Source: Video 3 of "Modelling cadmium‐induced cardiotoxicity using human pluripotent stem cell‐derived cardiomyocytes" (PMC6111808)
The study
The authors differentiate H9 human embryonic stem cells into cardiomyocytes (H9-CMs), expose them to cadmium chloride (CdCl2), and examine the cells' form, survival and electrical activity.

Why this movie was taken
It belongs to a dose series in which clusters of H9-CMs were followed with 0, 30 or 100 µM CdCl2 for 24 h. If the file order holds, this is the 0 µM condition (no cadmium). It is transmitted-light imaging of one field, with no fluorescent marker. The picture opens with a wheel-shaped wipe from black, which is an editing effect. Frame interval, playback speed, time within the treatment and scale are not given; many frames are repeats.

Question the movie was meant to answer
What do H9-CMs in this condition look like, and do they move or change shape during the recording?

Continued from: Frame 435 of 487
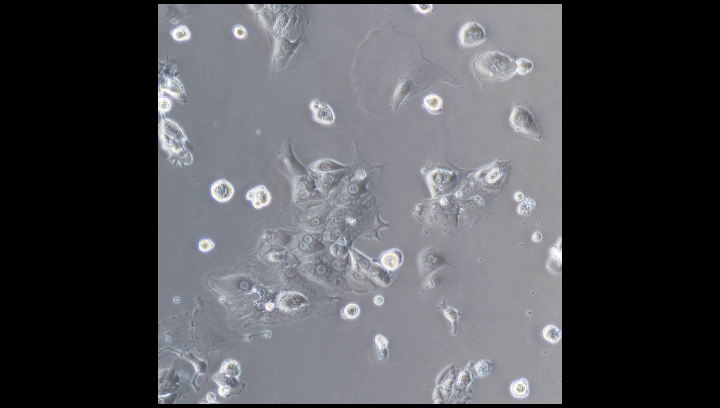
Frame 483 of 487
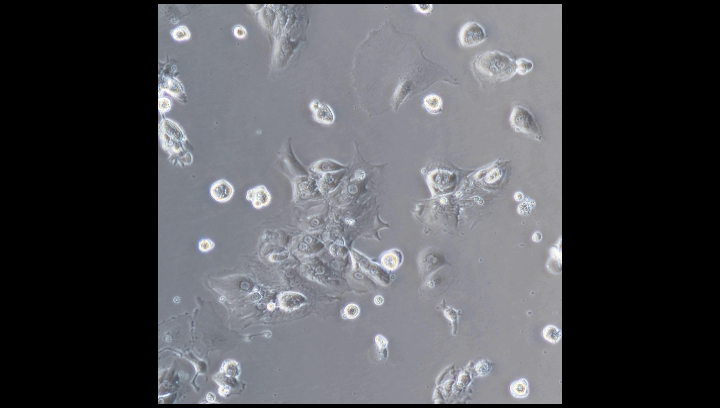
The main island starts a sixth beat after resting flat for most of the interval. Its cells bunch together at the end: the cell just below the lens-shaped one rises sharply, creases gather where the upper and middle parts meet, the cell below the paired nuclei crumples, and the thick bright cell near the lower margin rounds up. The long flank cells are again ahead of the upper cells by less than one image interval, consistent with rapid gap-junction spread, though neither voltage nor calcium is imaged. Release is not yet visible.

The upper island's lowest cell relaxes early, from crisp to smooth, and the rest of that group is only starting its next pull at the end. The second island contracts fully, by nearly 2%, slightly before the main one, so it has now moved ahead of it. The edge cluster has contracted and is easing. Such changing order is what independent rhythms produce.

The anchored tips and the thin sheet end where they began: the myocytes beat in place, without visible migration or detachment. The knob on the oval cell's attached round body persists.

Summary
Cardiomyocytes grown from human stem cells sit here in attached islands among flattened and round single cells, and many of them beat. In such cells, calcium release shortens the sarcomeres and calcium removal lets them relengthen; gap junctions can share the excitation. None of these molecules is imaged.

The main island opens already contracted, begins to relax at frame 20, then contracts again near frames 83, 162, 246, 319, 399 and 477: one beat every 79 frames, shortened for about a third of each cycle. Its interior shrinks by about 0.85% in area each time while the pointed tips stay fixed. The long flank cells usually lead and the upper cells follow within about one image. Other groups keep other intervals: the second island about 73 frames, the bright edge cluster about 70, and the upper island about 62. The isolated oval cell and its half-rounded neighbour beat every 42–43 frames.

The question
The movie answers it. The cells form cohesive islands with tapered margins, thin spread cells and round cells, some perhaps dying, and they change shape by beating in place. Contracted states are seen in frames 8, 93 and 261, relaxed ones in 42, 136 and 371. Each group moves inward when it shortens and returns almost exactly, while the thin sheet and bumpy round cell stay still, so focus or drift cannot explain it. Nothing crawls or detaches. The picture refreshes about every five frames, enough for relative timing, but real beats per minute cannot be given without the playback speed. File order suggests this is the clip of digested, replated H9 cardiomyocytes. The next clip, probably 0 µM cadmium, shows similar beating islands; no regular beating was found in the following two, and the last shows rounded cells and debris. These are different fields, so the contrast is only suggestive.

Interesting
1. The islands beat at different intervals and drift in and out of step: the second island pulls while the main one is flat at frame 42, with it at frame 399, and ahead of it at frame 472. They probably have separate pacemakers and no effective coupling across the gaps. In other work, intervals differed widely among isolated human cells and clusters, and two clusters synchronized once brought into contact (PMC8178324). Confidence is high for separate rhythms. Growing a cell bridge between two islands, then cutting it, would test contact.

2. The oval cell and its half-rounded neighbour share one rhythm across a narrow visible gap, with the neighbour usually slightly ahead (frames 46, 89, 126, 173). A thin unseen contact may couple them, or pull through the dish may entrain one to the other. Confidence is high for the shared rhythm, low for its cause. Calcium imaging with gap-junction block, or a rigid barrier between them, would separate these.

3. The main island's tips stay fixed while its interior converges (frames 72 to 93). Adhesions probably hold the edge so that much of the force loads the substrate, or border cells may not contract. Confidence is high for the anchoring, low for its cause. Traction force microscopy with troponin and vinculin staining would tell.

4. The small round body attached to the oval cell grows a knob between about frames 120 and 261 and keeps it. It is probably a bleb, perhaps on a dying cell. Confidence is moderate. A membrane dye and a death marker would decide.

